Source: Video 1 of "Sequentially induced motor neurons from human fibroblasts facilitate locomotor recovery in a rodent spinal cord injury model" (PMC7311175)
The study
The authors convert human fibroblasts into induced motor neurons (iMNs) by adding two transcription factors, POU5F1 (OCT4) and then LHX3, and test how far the resulting cells resemble spinal motor neurons, in culture and after transplantation into rats with spinal cord injury.

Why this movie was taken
It is part of the tests of iMN function in culture. Mouse C2C12 myoblasts were differentiated into multinucleated myotubes, and iMNs were added on top; the co-culture had been kept for about 3 weeks. It is a single panel of live cells, apparently in transmitted light, with no fluorescent marker visible, so colours do not report any molecule. No label says which structures are myotubes and which are iMNs. In part of the movie a printed label, "+µM100 curare", marks the addition of curare, an antagonist of nicotinic acetylcholine receptors, at 100 µM final concentration. Frame interval, real duration and scale are not given; many frames in the file are repeats.

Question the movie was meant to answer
Do the myotubes in the co-culture move, and if so in what pattern, and is there any difference between the parts without and with curare?

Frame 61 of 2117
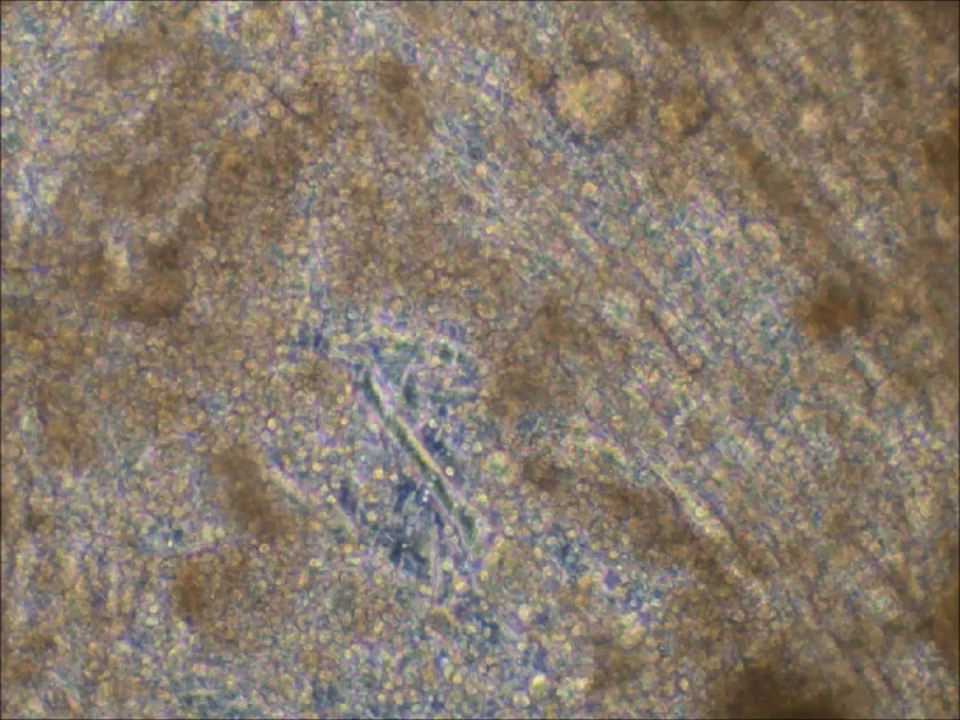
This dish holds two partners of a motor unit built from different species: mouse C2C12 myoblasts fused into multinucleated myotubes, and human fibroblast-derived iMNs added on top. In a working neuromuscular junction, a motor neuron spike releases acetylcholine, which opens nicotinic receptors on the muscle membrane; the resulting depolarisation triggers calcium release from the sarcoplasmic reticulum, and actomyosin shortens the fibre. Curare competes with acetylcholine at those receptors, so it should stop twitching driven by the neurons. C2C12 myotubes can also twitch on their own in other cultures, and movement that starts inside the muscle should largely survive the drug. Movement alone therefore cannot prove innervation.

After about three weeks the culture is crowded and layered. Long, straight, roughly parallel cells, clearest in a thinner patch near the centre, are probably myotubes, their alignment typical of fused C2C12 cells. The small rounded bodies covering them could be iMN somata, unfused myoblasts or dying cells, and the dense masses are probably cell piles. Without a marker, neurites and junctions cannot be identified. No curare label is present, so this appears to be the untreated state; one frame cannot say whether any fibre is contracting.

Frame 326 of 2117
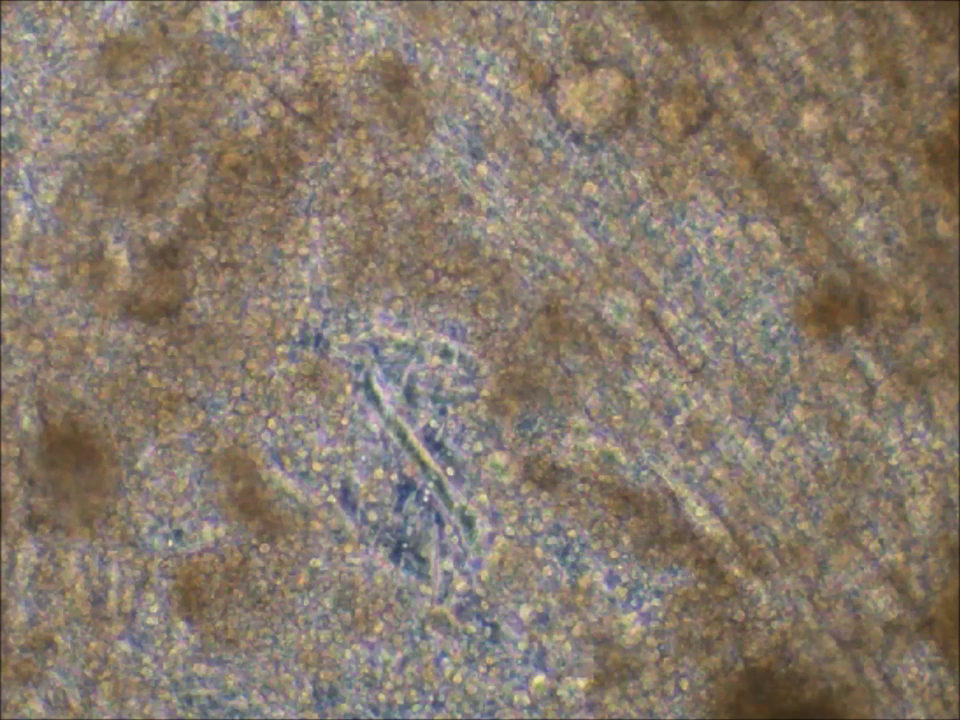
The muscle layer is already twitching without the drug. Six times in this interval (near frames 65, 97, 157, 189, 249 and 277) the thin patch and the cells around it are tugged roughly along the clearest probable myotube, toward its lower end, then return to the same place. Most tugs are over within a few frames and move cells by only a small fraction of a rounded cell's width, so widely spaced frames hide them. Neighbouring regions barely stir, which rules out a shaken dish. A quick pull with full relaxation fits calcium release and re-uptake in contracting muscle.

Near frame 233 a different movement appears: the oblique strands and the layer above the patch draw toward each other while the patch hardly moves. This is probably a second contracting group.

A dark mass also enters beside the thin patch, moving down and inward, then broadening. It does not recoil and the rounded cells beside it stay put, so it is probably a loose clump in the medium. Regular twitching alone does not show that iMNs drive the muscle.

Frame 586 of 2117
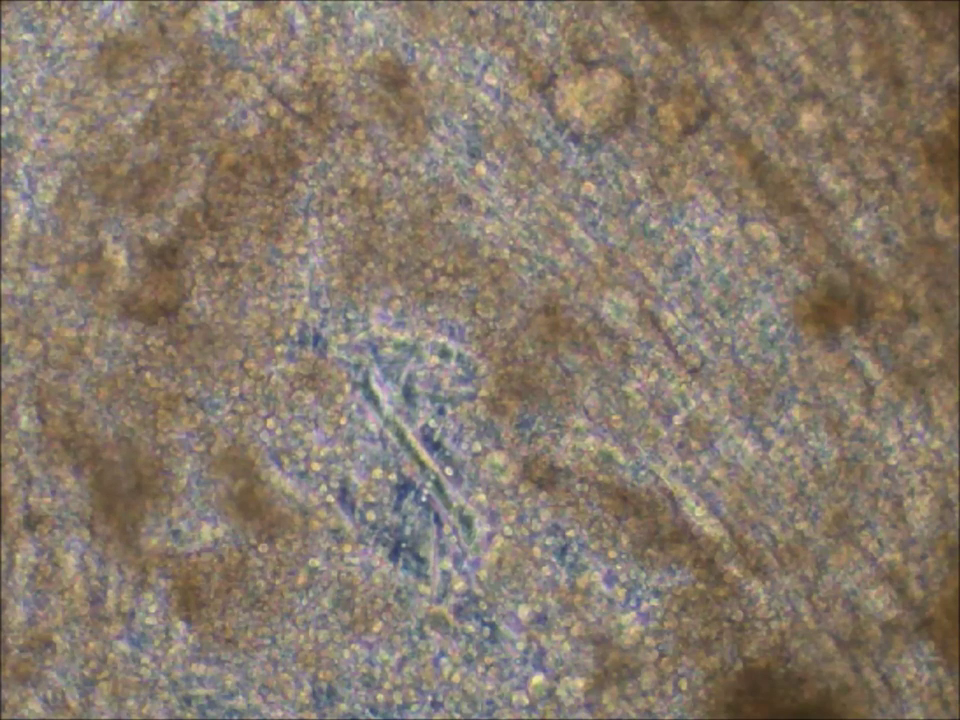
The muscle keeps twitching, and pulls now come from two directions. Six pulls (near 341, 377, 417, 449, 497 and 565) again draw the thin patch toward the clearest probable myotube's lower end. Three weaker ones (near 353, 409 and 573) draw the patch and the layer above it the opposite way. Each relaxes to about the starting position. Opposed pulls on one cell sheet suggest at least two contractile units attached to it, probably myotubes hidden beneath the rounded cells. The visible fibre is carried along, and its own shortening is too small to resolve. A sideways slide of the whole field near 530 moves every cell equally, so it is the dish or stage and not muscle.

The dark mass moves differently. It spreads and shifts inward, most abruptly near 337 to 353, then creeps on, paling into an oblique smear without recoil. Its abrupt step overlaps two twitches, so a mechanical nudge is possible, but a loose clump drifting above the layer remains likelier. No curare label is present.

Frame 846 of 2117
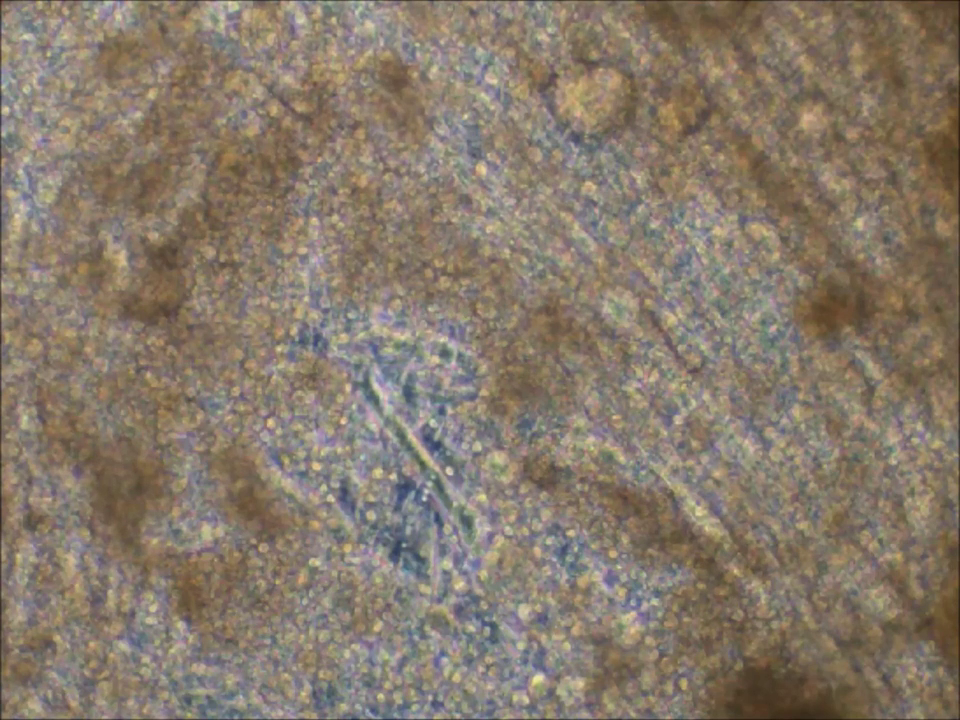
The muscle still twitches without the drug, but less often. Three clear pulls (near 633, 709 to 725 and 797) draw the thin patch toward the lower end of the clearest probable myotube and then release it. A weak opposite tug near 705 comes just before the second. That second pull grows in steps and is held longer than the earlier brief twitches, as when a fibre is activated again before it has relaxed or when neighbouring fibres join in; the movie cannot tell these apart. Forward pulls are now about 70 to 85 frames apart, compared with 28 to 64 earlier. The slowing could reflect less frequent firing in iMNs or in the muscle's own pacemaking.

The dark mass creeps slightly and then nearly stops without springing back. Since the layer twitches repeatedly and the mass does not follow its rhythm, the mass is unlikely to be a flap pulled by these fibres and is more likely a clump settling on the cells. No curare label is present, so receptor block does not explain the lower rate.

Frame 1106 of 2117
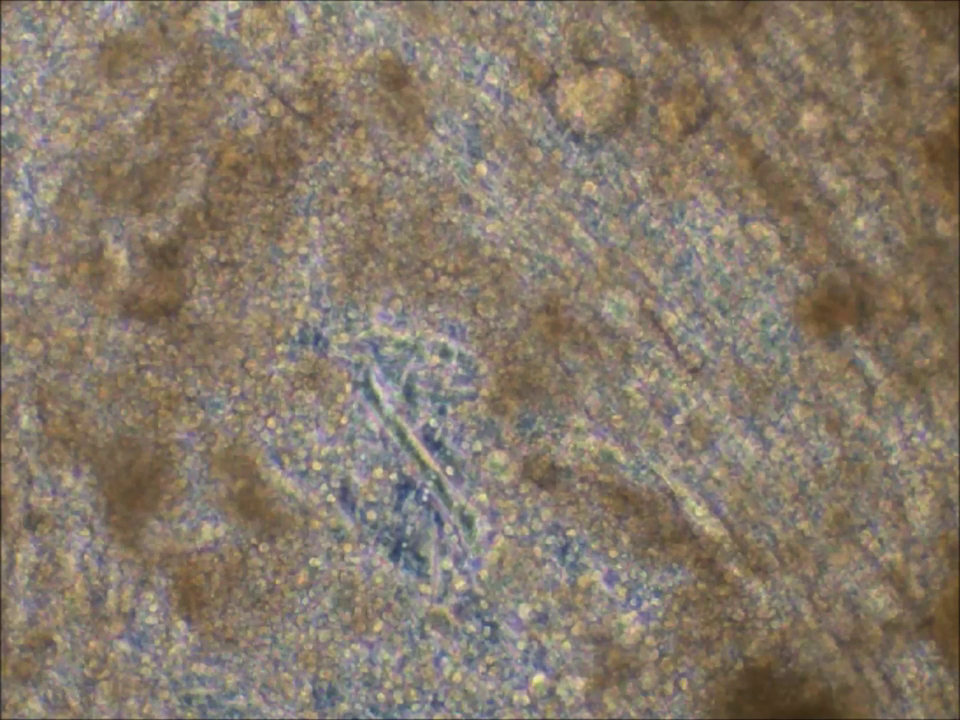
The untreated muscle twitches with larger excursions than at the start. Four forward pulls (near 869, 953, 1009 and 1101) sweep the thin patch, the layer above it and the oblique strands toward the clearest probable myotube's lower end, then all relax. The largest movement has grown by roughly half since the first twitches, so more fibres may be joining in, each may be shortening more, or the layer may be yielding more easily. Smaller opposite tugs near 933 and 985 come about 20 frames before the pulls at 953 and 1009. That ordering suggests coupled contractile units, through shared drive or because one stretches the other, but the movie does not show which.

The layer returns to nearly the same resting length each time, so no contracture is building up. The dark mass scarcely changes and is not tugged in time with the twitches, further evidence that it is not firmly attached to these fibres. Curare is not yet labelled. This is the active baseline against which any receptor block has to be judged.

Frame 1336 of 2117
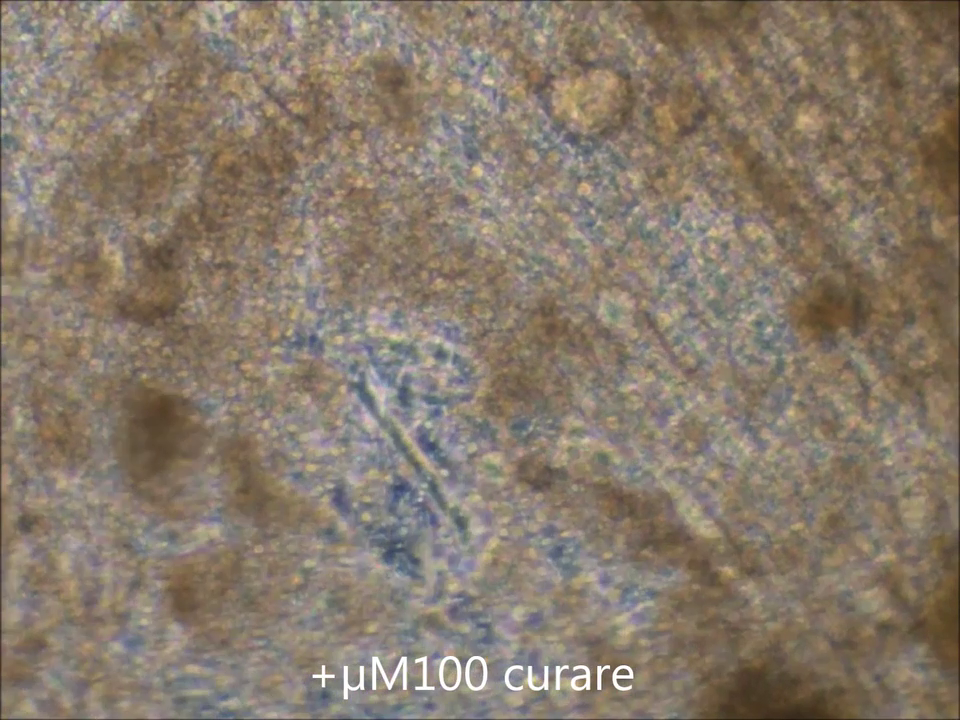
The last twitches come just before curare is labelled. Two paired events, each a small opposite tug and then a strong pull toward the clearest probable myotube's lower end (near 1169 then 1189, and 1233 then 1249), repeat the untreated pattern. The label appears by 1257, as the last pull relaxes. No further twitch of this kind is resolved up to 1336. The blank is still shorter than the longest untreated pause, and defocus and stirring could hide a small twitch, so block cannot yet be judged.

Adding the drug probably disturbs the medium: the thin patch briefly blurs near 1269, broad shadow bands cross the field, and two other loose shadows drift over the cells. In the same stretch the dark mass jumps inward over the small pile, then draws partly back. This favours loose material carried by flow over muscle pulling a flap. The sideways smearing at the end spreads across much of the field, more like motion of the dish than shortening along fibres.

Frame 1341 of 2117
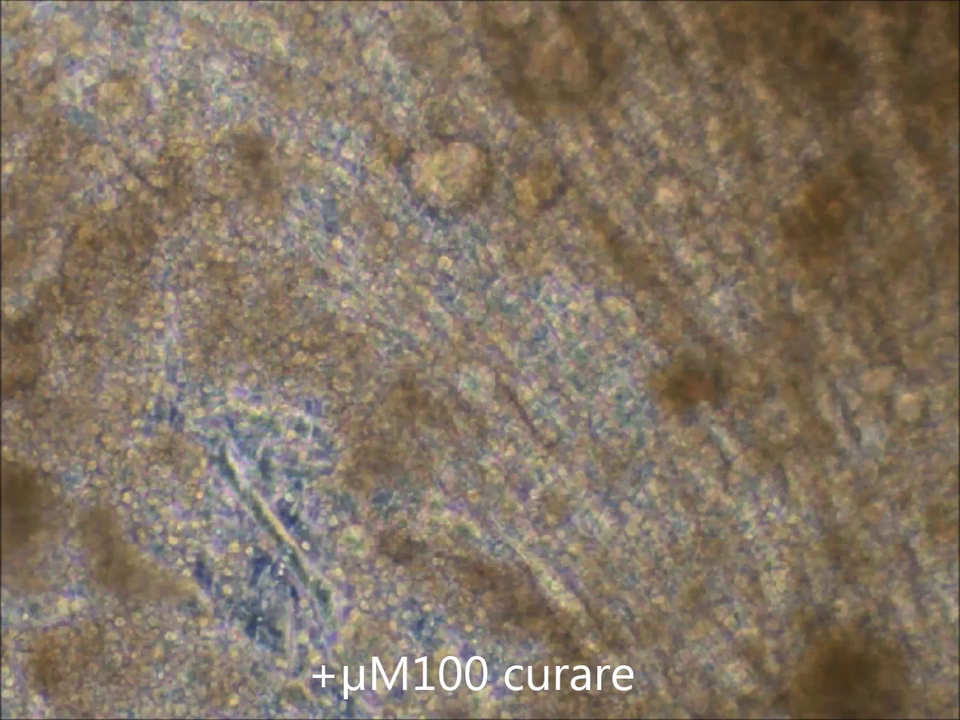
The muscle layer does not contract here; the whole culture is carried across the view as one sheet, most likely because the dish or stage was moved. The thin patch with its long, probable myotubes, the rounded pile above it and the darker piles beyond all shift by the same distance in the same direction. The clearest fibre keeps its length and angle, whereas a contraction would bring its ends closer together and strain neighbouring cells unevenly. Its changed contrast fits refocusing.

The sideways smearing in my previous note was therefore probably the start of this move. The dark mass travels with the layer and keeps its spacing from the small pile, so it is probably resting on or loosely attached to the cells, though surrounding medium could also carry it along.

The shift exposes more long, nearly parallel strands, probably aligned myotubes. Nothing here tests receptor block, because displacement of the dish would mask small twitches.

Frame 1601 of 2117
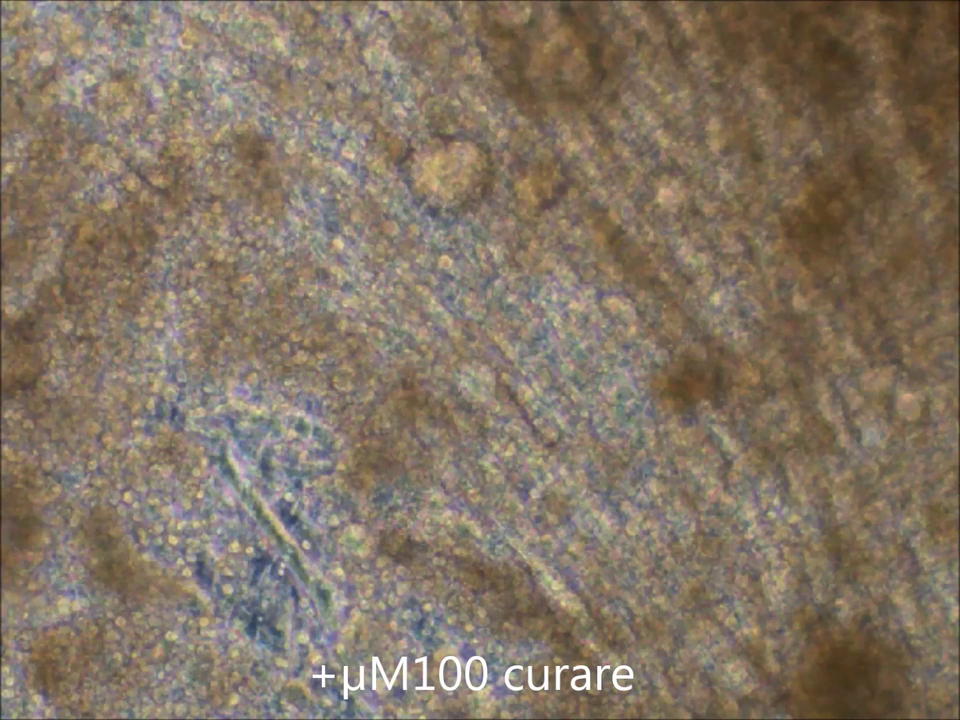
The dish is still again, and under curare the muscle has stopped twitching. The clearest probable myotube, the strands and the piles beyond it show none of the quick tug-and-return movements that came at least four times in every untreated interval of this length. The patch is still in view and sharp enough for similar pulls to show. Silence after nicotinic block is what nerve-driven contraction predicts: acetylcholine, if released, no longer depolarises the muscle. In other motor neuron and muscle co-cultures, tubocurarine likewise halts contraction (PMC7599749, PMC6444989). Here the medium was disturbed and the dish moved when the drug went in, so handling could also have quietened the muscle.

The dark mass to the left is the only clear mover. It withdraws outward, away from the small pile, shrinking and paling mostly early in the interval. The pile and nearby rounded cells do not follow. Gradual slowing without repeated pulls fits a loose clump drifting in medium still settling after disturbance.

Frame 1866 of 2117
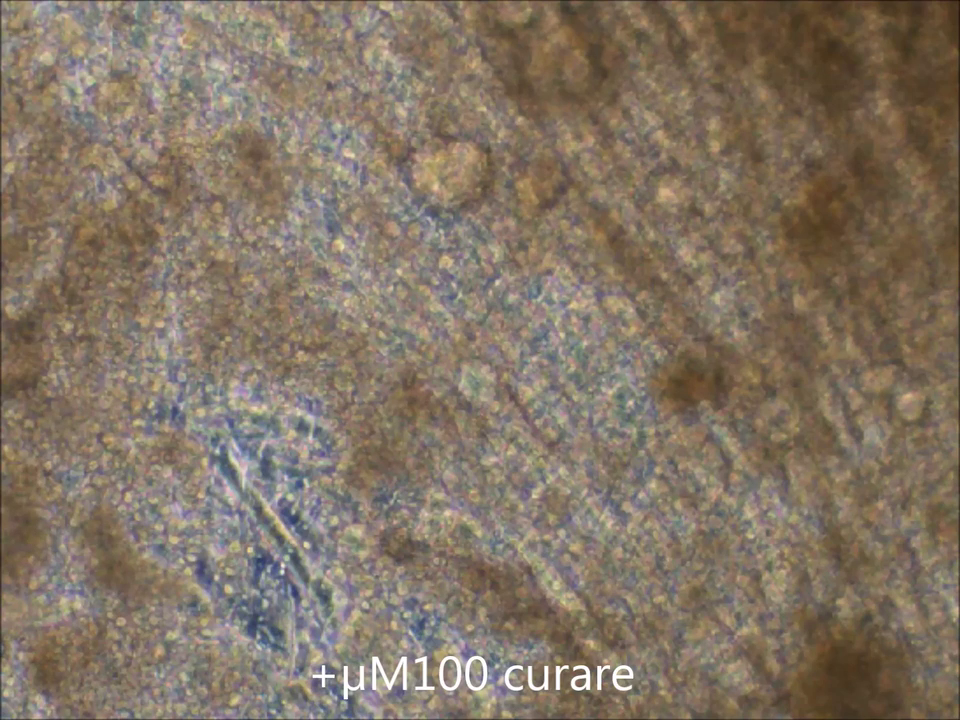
Under curare the attached muscle layer stays at rest. Neither the forward pulls nor the opposite tugs return, and the clearest probable myotube keeps its length, angle and both ends in place. Most of the gain in contrast along its edges comes in a step near 1629 and the frames just after, across much of the field and without displacement of the fibre, so it is refocusing rather than thickening or shortening.

The dark mass to the left has nearly stopped withdrawing. The small pile beside the thin patch does not move with it, which fits a loose clump coming to rest as the medium settles.

The continued silence makes a chance pause between twitches unlikely, because it has now lasted several times longer than any untreated pause. It supports a need for acetylcholine receptors in the earlier twitching. Contraction paced inside the muscle should have carried on under the drug, unless handling or the passing of time stopped it.

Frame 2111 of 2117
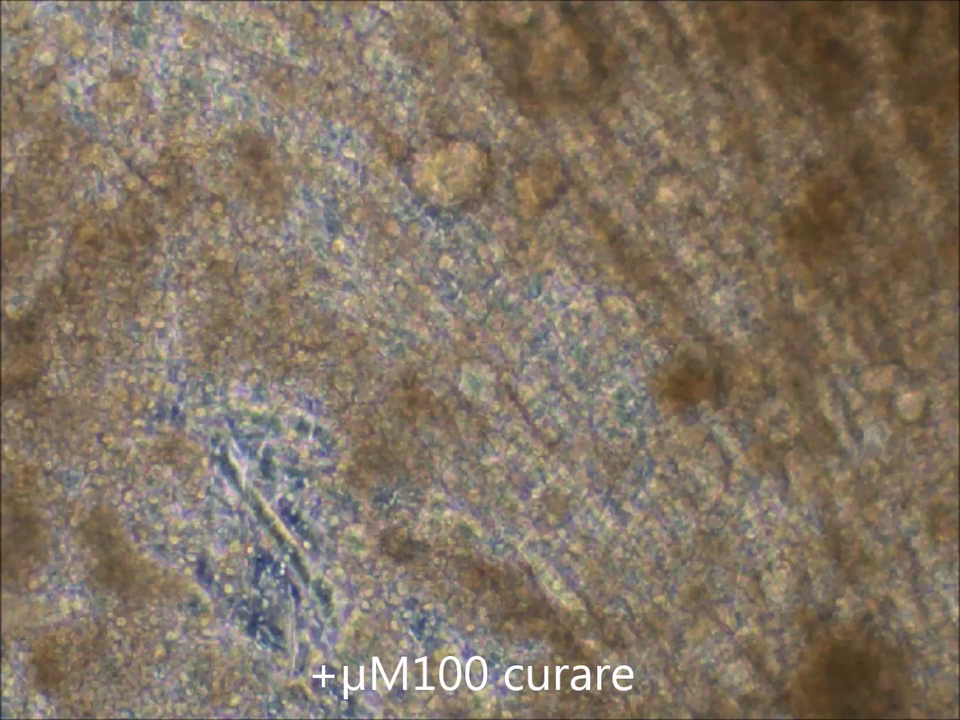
The co-culture remains at rest to the end under curare. The clearest probable myotube in the thin patch keeps its length and both ends in place, and the parallel strands and dark piles hold their spacing. No tug-and-return movement is seen anywhere in the layer, even ones a quarter the size of the untreated twitches. The loose dark mass to the left has also stopped, perhaps paling slightly.

The untreated muscle moved about 30 times in some 1,200 frames; at that rate roughly 19 movements would be expected in the steady frames under the drug, and none appears. The simplest reading is that the twitches needed open acetylcholine receptors, as expected if the iMNs were releasing acetylcholine onto the myotubes. C2C12 myotubes can contract without nerves in other cultures (PMC7411013), but such muscle-paced activity should largely resist curare. What is missing is a washout that brings twitching back, a vehicle addition to exclude the effect of handling, and myotubes without iMNs.

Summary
The dish pairs mouse myotubes with human iMNs. In a working junction, acetylcholine released by the neuron opens nicotinic receptors, the muscle depolarises, calcium is released and actomyosin shortens the fibre. Curare blocks the receptor step but should largely spare contraction that starts inside the muscle.

Real time is unknown, so times are frame numbers. From 61 to about 1255, without curare, the thin patch and its surroundings twitched about 30 times, in small tugs that mostly lasted a few frames and then fully relaxed. A dark mass beside the patch drifted in, stretched and nearly stopped without following these twitches. The curare label appeared by 1257, as the last pull relaxed. Defocus, shadow bands, drifting clumps and a jump of the dark mass followed, probably from drug addition, and by 1341 the whole culture had been moved. From then to 2111 the layer was still, while the mass withdrew and came to rest. The mass is most likely a loose clump.

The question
Yes, the myotubes, or the layer they pull on, move without curare. Three patterns recur or appear: 21 forward pulls of the thin patch toward the clearest probable fibre's lower end; eight weaker opposite tugs; and one event near 233 in which the oblique strands and the layer above the patch drew together. The forward pulls repeat irregularly, about 28 to 64 frames apart early and 56 to 92 later, and the largest excursion grew by roughly half.

Under curare no such twitch occurs in about 770 frames after the dish move, although roughly 19 would be expected at the untreated rate and even quarter-size ones should have been visible. This difference fits twitching that depends on acetylcholine receptors, and so supports drive by the iMNs. Tubocurarine also stops contraction in other nerve and muscle co-cultures (PMC7599749, PMC6444989). It is not proof of innervation: there is one field, and no vehicle addition, washout or muscle-only dish, and the drug came with stirring and a dish movement.

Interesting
1. In six of eight cases an opposite tug comes 8 to 24 frames before a strong forward pull. Two myotube groups might share a motor neuron, or one might stretch and trigger the other. The order is clear, but its cause is a guess. Calcium imaging of both groups, with and without curare, would separate shared drive from mechanical coupling.

2. Twitches become rarer but larger before the drug. Longer rest might let each contraction recover further, or more fibres might be joining in. The trend is measured in one field, so confidence in either cause is low. Faster recording with force or calcium readout would test them, and pacing the muscle electrically at set intervals would show whether rest alone enlarges a twitch.

3. A compact rounded pile with a sharp rim, above the thin patch, keeps its shape from 61 to 2111. It could be clustered iMN somata, which might innervate several fibres, or unfused or dying cells. Confidence is low. Human nuclear antigen, a neuronal marker and labelled bungarotoxin would identify it and any receptor clusters near its neurites.

